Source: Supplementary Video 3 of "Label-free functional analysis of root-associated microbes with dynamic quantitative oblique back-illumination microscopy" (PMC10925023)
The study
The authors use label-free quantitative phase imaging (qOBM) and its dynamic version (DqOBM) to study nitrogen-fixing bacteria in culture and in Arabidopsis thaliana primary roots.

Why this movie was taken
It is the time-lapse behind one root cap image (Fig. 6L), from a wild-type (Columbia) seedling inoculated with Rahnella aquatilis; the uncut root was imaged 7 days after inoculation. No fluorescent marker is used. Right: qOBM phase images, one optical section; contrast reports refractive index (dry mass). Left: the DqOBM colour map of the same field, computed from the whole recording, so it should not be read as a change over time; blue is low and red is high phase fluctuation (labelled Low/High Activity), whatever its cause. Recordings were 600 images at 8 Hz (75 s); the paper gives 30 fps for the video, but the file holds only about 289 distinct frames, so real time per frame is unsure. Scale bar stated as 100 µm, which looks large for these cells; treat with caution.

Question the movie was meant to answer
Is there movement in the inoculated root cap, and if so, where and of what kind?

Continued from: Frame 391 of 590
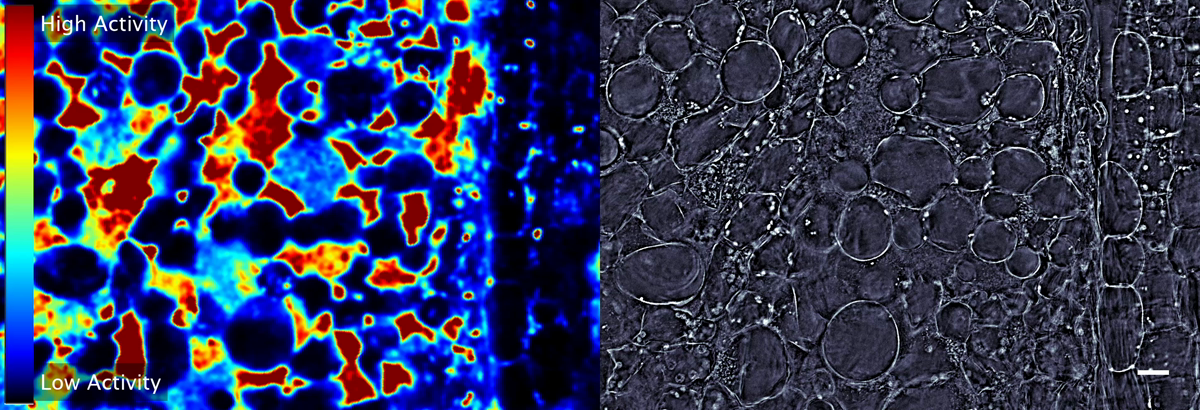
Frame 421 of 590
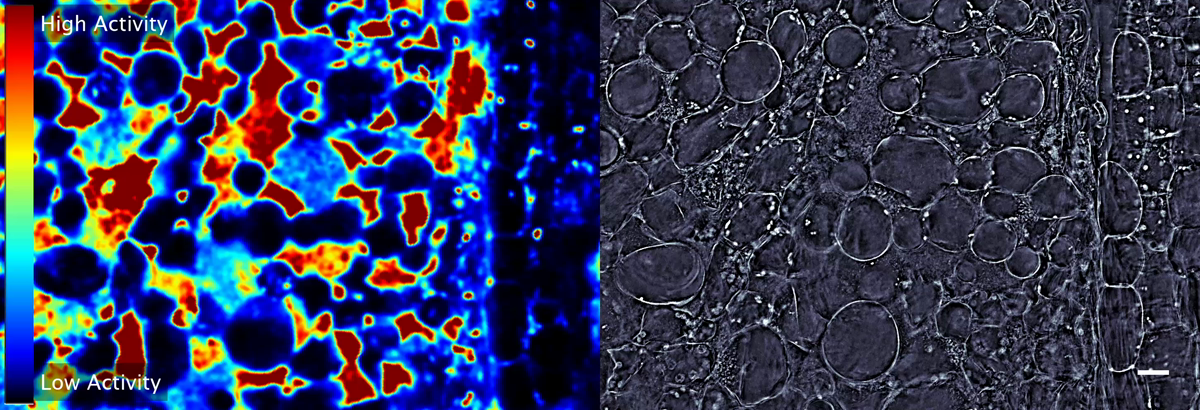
The cap stays in its steady state: grains keep jostling in the broad fine-grained pocket and in the corner pocket, while the rounded outlines, the wedged granule cluster and the neighbouring compartment's curved band hold still.

The speckled large compartment between these pockets deserves a second look. Its smooth interior carries sparse, faint specks that change place, close to the noise but more than in the banded compartment. They lose their pattern faster than the dense grains of the pockets do. The whole-recording map gives this compartment an intermediate value, whereas the banded one stays low. If it is an intact vacuole, bacteria would probably be excluded and its specks would be small bodies diffusing in sap, a thermal motion well known in plant vacuoles. Fluctuation above the lowest level would then not require bacteria.

The brighter pockets differ in holding more and denser particles, which move less. Their activity still needs a bacterium-free comparison before it is credited to Rahnella.

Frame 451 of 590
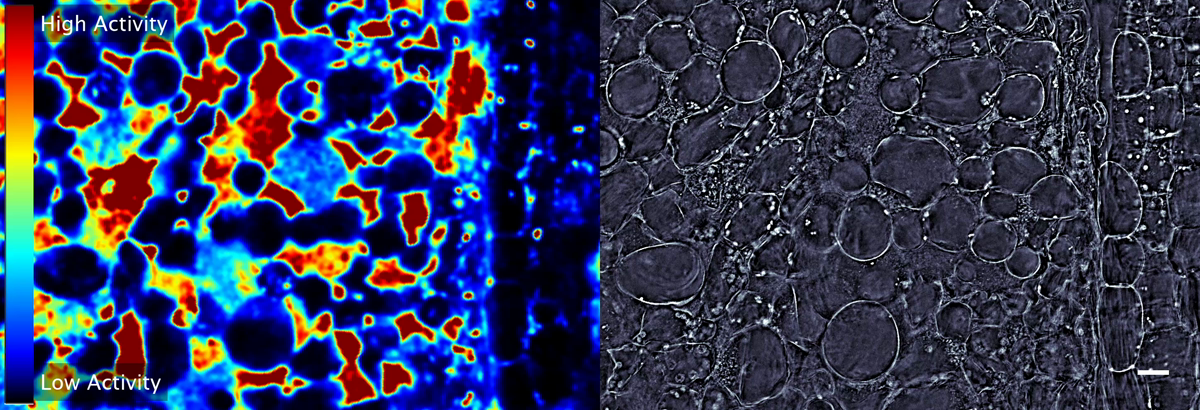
The cap stays in its steady state: its grains keep jostling in place, and no cell shifts, swells or bursts. The narrow wedge between the speckled large compartment and the rounded cell below it shows this clearly. Its grains wobble within fixed curved edges, and the whole-recording map is high there, as it is in the corner pocket nearby. The bright beads where neighbouring rounded outlines touch hold their positions, so they are probably organelles or other bodies pinned in thin cytoplasm or against a wall.

The lone bright body in the smooth compartment next to the crumpled strip moves again, by more than half its width toward the strip. So far it has wandered but made net headway in one general direction. That is far too slow for swimming, and could be settling or a weak current in sap.

The two pockets look sealed from each other by touching outlines, but this is one optical section, and they may join above or below it. Connected gaps between cells would give bacteria a route through the cap, while connected cytoplasm around several vacuoles would give the same pattern without them.

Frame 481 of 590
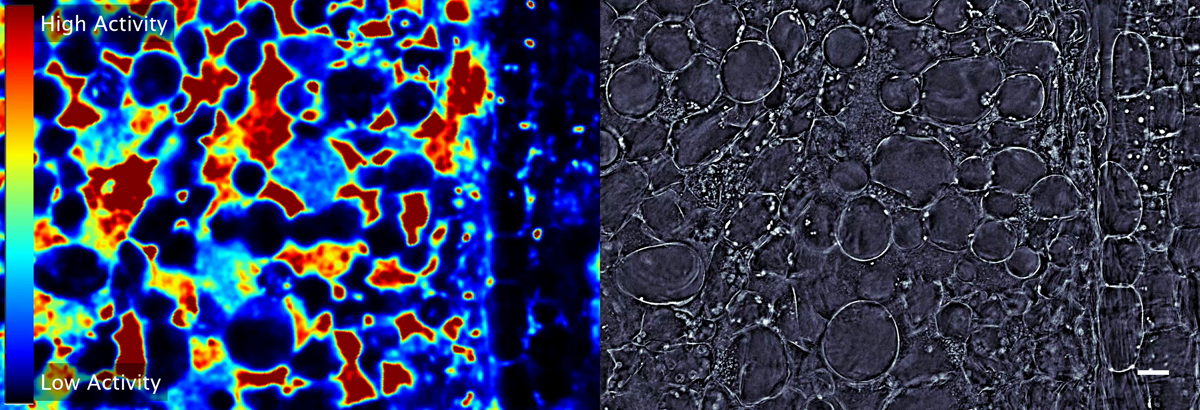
The cap stays in its steady state. The densely packed pocket and the small wedge between the rounded cells above it both keep their grains jostling, without net flow or spread. In the wedge, fine grains wobble right beside a row of bright bodies that keep their order, so loose and fixed material lie almost in contact. A few short, straight lines at the base of the packed pocket also hold position and are probably wall folds or fragments rather than free rods.

Grain size offers a rough check on identity. The stated scale would make the rounded cells more than 200 µm across, far too large for Arabidopsis cap cells. If the bar is really about 10 µm, which is my guess, the grains are near 1 µm. That suits bacteria, but also mitochondria and similar cell debris, and it is close to what the optics can resolve, so size does not settle what is jostling.

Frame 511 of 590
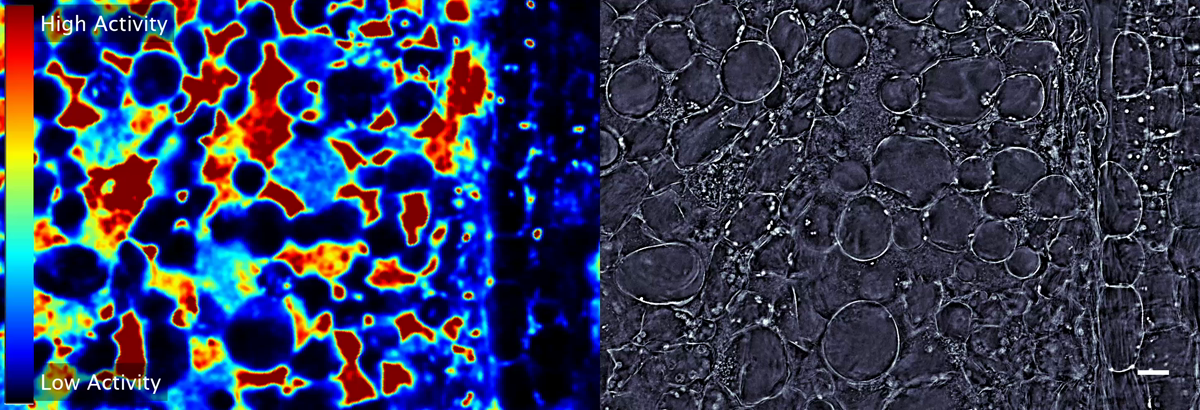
The cap stays in its steady state: the grains of the packed pocket wobble about their places, while the cells just below it keep their outlines, their rim granules and, in one, a compact cluster of dense bodies. This contrast makes sense if the pocket lies outside the vacuole, either as dense cytoplasm or as a cell that has lost its vacuole. The neighbours still have smooth, vacuole-like centres with granules held at the edge, whereas the pocket has grains throughout, within straight borders meeting at an angle.

In Arabidopsis root cap cells, programmed death breaks down mitochondria, nuclear envelope and endoplasmic reticulum first, and the large vacuole collapses late (PMC7615778). A dying cell of that kind would be left mostly with debris, so intact mitochondria would be less expected there than in living cytoplasm. Bacteria could equally have entered an emptied cell, but neither entry nor collapse is seen here. The whole-recording map also shows a small island of lower fluctuation inside the pocket, perhaps a body held in place or an area with fewer grains, so its contents may not be uniform.

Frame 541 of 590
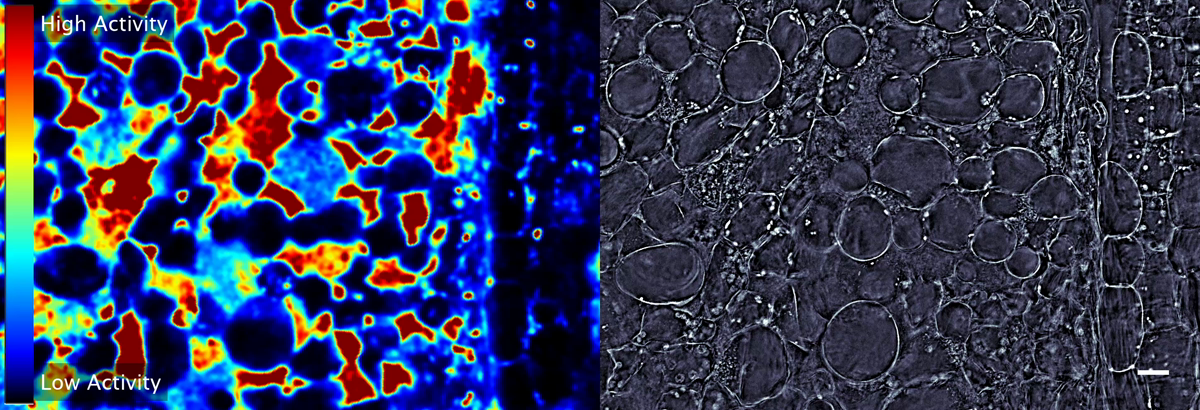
The cap stays in its steady state: grains keep jostling in the packed pocket and in the small wedge above it, while the bright bodies lining the wedge and the neighbouring cell's compact cluster hold position.

The elongated cell between these two agitated areas still has a smooth interior, nearly free of grains, and its outline does not move. Its boundary therefore probably still excludes the grains, as an intact wall or vacuole membrane would. Even so, the whole-recording map gives its interior an intermediate value, and a few faint specks appear in it, close to the noise. They resemble those of the speckled large compartment and turn over faster than the packed grains. Small particles diffusing in its sap could explain this, or blur from agitated material above or below the optical section.

Intermediate fluctuation is therefore not evidence that bacteria are inside this cell. The sharper contrast lies between grain-filled and smooth compartments, and it fits bacterial occupation, dense cytoplasm or local cell breakdown.

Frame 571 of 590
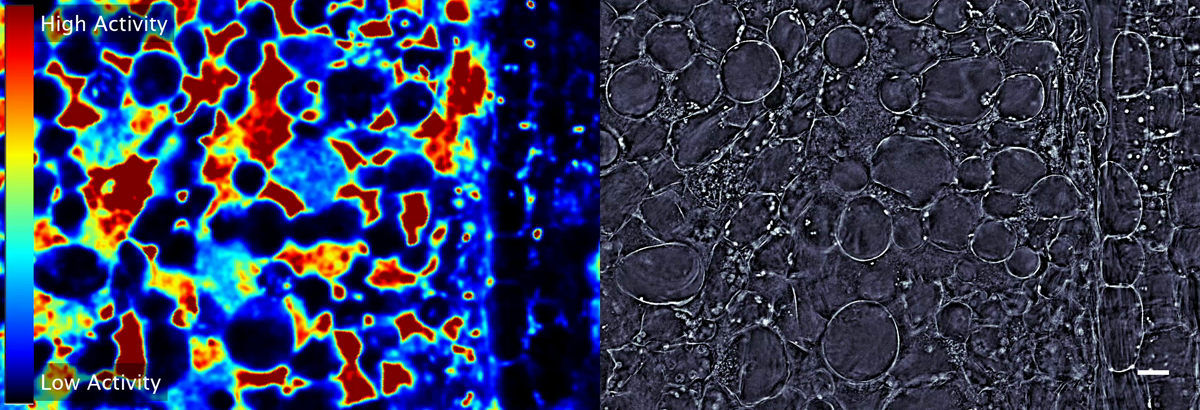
The cap ends much as it began: grains keep jostling in the broad fine-grained pocket and in the wedge beneath the speckled compartment, while the rounded outlines, the banded compartment and a small group of dense bodies in a neighbouring cell hold still. So the movie does show movement in this inoculated cap. It is sustained, local, without net flow and mostly small, and it is strongest in grain-filled spaces around the smooth compartments.

What drives it stays open. Besides packed bacteria and thermally jostled debris, living cytoplasm must be considered. In Arabidopsis leaf cells, mitochondria wiggle over short distances without needing actin filaments, apart from their actin-based long runs (PMC7935954). So missing streaming does not rule out a living plant cell. Heat alone would persist if metabolism were blocked, whereas motor-driven agitation or swimming should fall. Separating those two would still need an uninoculated root or a labelled Rahnella strain.

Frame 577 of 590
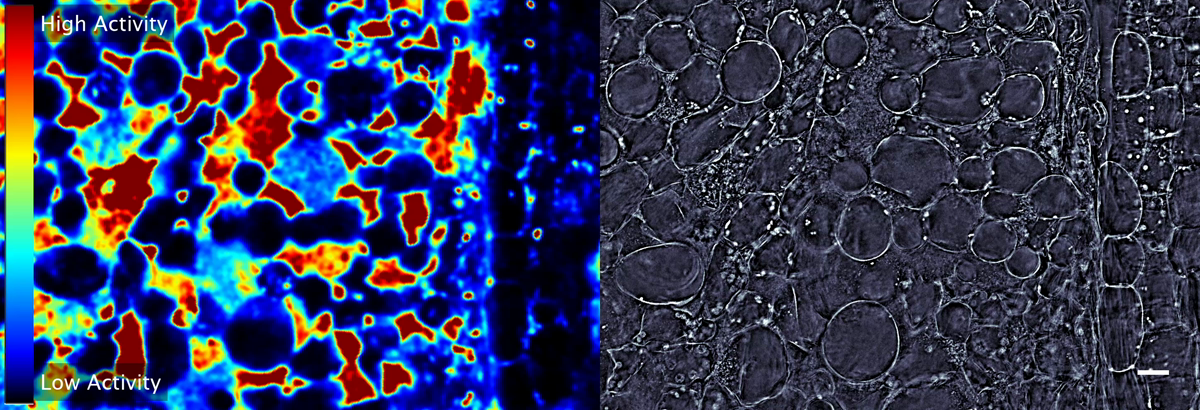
The cap does not visibly change state over this very short interval: the packed pocket's grains stay almost exactly where they were, and so do the neighbouring cell's compact group of dense bodies and the curved lines in the oval cell. Beside the oval cell, a pocket of coarser bodies also keeps its arrangement.

The brevity is itself useful. The tissue images advance only until frame 576 and then freeze, so this interval holds about five new images, little more than half a second if they come from the 8 Hz recording. A free particle about 1 µm across in water would diffuse roughly its own width in that time. The grains move much less, so if my guess about their size is right, they are not free in a watery fluid. Crowding, a gel or dense cytoplasm probably restrains them. Heat is ample to drive so small a motion; neither swimming nor motor-driven agitation is needed, though neither is excluded.

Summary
The root cap shields the root tip, and its loosening, mucilage-rich tissue can feed and shelter bacteria. In this inoculated cap, rounded compartments with smooth, low-dry-mass interiors, probably vacuoles or vacuolated cells, sit among pockets packed with fine grains. From frame 1 until the image freezes at frame 576, probably about 70 s of real time at the stated 8 Hz, the grains kept jostling inside fixed pockets without net flow, spread, surge or pause. The movement is small. Over 30 frames, dense grains that can be followed shift by only about a tenth of their own width (frames 1–31, 241–271), and the finest speckle by a fifth to a quarter (frames 211–241, 301–331). Shifts build up slowly (frames 361–391) and are barely detectable between frames 571 and 577, so the grains are caged by crowding, gel or cytoplasm. Over the same period no compartment visibly swelled, burst or filled. Granules on compartment rims, compact clusters of dense bodies and the crumpled strip beside the ordered files held position, and the box-shaped cells beyond stayed still (frames 121–151). The cap was therefore in a steady state: local agitation beside anchored material, with neither colonisation nor cell death seen in progress.

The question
The movie answers partly. Movement is present and its place is clear: grain-filled pockets around the smooth compartments, seen in the packed pocket (frames 1–31, 91–121, 481–511), the corner pocket (61–91, 361–391) and beside the crumpled strip (271–301). The whole-recording map agrees, staying low in most smooth interiors and the ordered files, but it ranks slow, dense grains above faster, faint ones. The kind of movement is confined jostling without shared direction. Most dense grains can be followed and none makes a directed run, so free swimming is not seen in those pockets; in the finest speckle, where many grains are lost, short runs could be missed. In another recording of this study, loose round cells outside the root cells, probably bacteria, shift about half their width in the same number of frames, so larger motion would have shown. The cause is not answered: packed or attached Rahnella, debris moved by heat, and organelles agitated in cytoplasm all fit.

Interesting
First, mobile grains lie almost touching fixed bright bodies (frames 451–511), and one lone bright body in a smooth compartment drifts two to three of its own widths over the movie (frames 61–91, 421–451). This could mark loose material beside anchored cytoplasm or wall, with freer sap inside vacuoles. I am fairly sure of the contrast, but unsure of its cause. Membrane and wall dyes with particle tracking would test it.

Second, the straight-walled pocket holds grains throughout, while its neighbours keep smooth centres (frames 481–541). It may be dense cytoplasm, or a cap cell whose vacuole collapsed, perhaps later occupied by bacteria. In Arabidopsis cap cells mitochondria break down before the vacuole does (PMC7615778), so intact organelles would argue for the first. Confidence is low, since neither death nor entry was seen. Viability and tonoplast markers with labelled Rahnella, in inoculated and uninoculated roots, would separate these.

Third, the smooth speckled compartment has intermediate fluctuation and its faint specks turn over faster than the dense grains, while its banded neighbour stays low (frames 61–91, 391–421). Particles may be diffusing in its sap, or out-of-focus motion may contribute. Confidence is low to moderate, because the specks are near noise. Optical sections through its depth and a vacuole dye would help; a metabolic inhibitor should spare purely thermal motion.

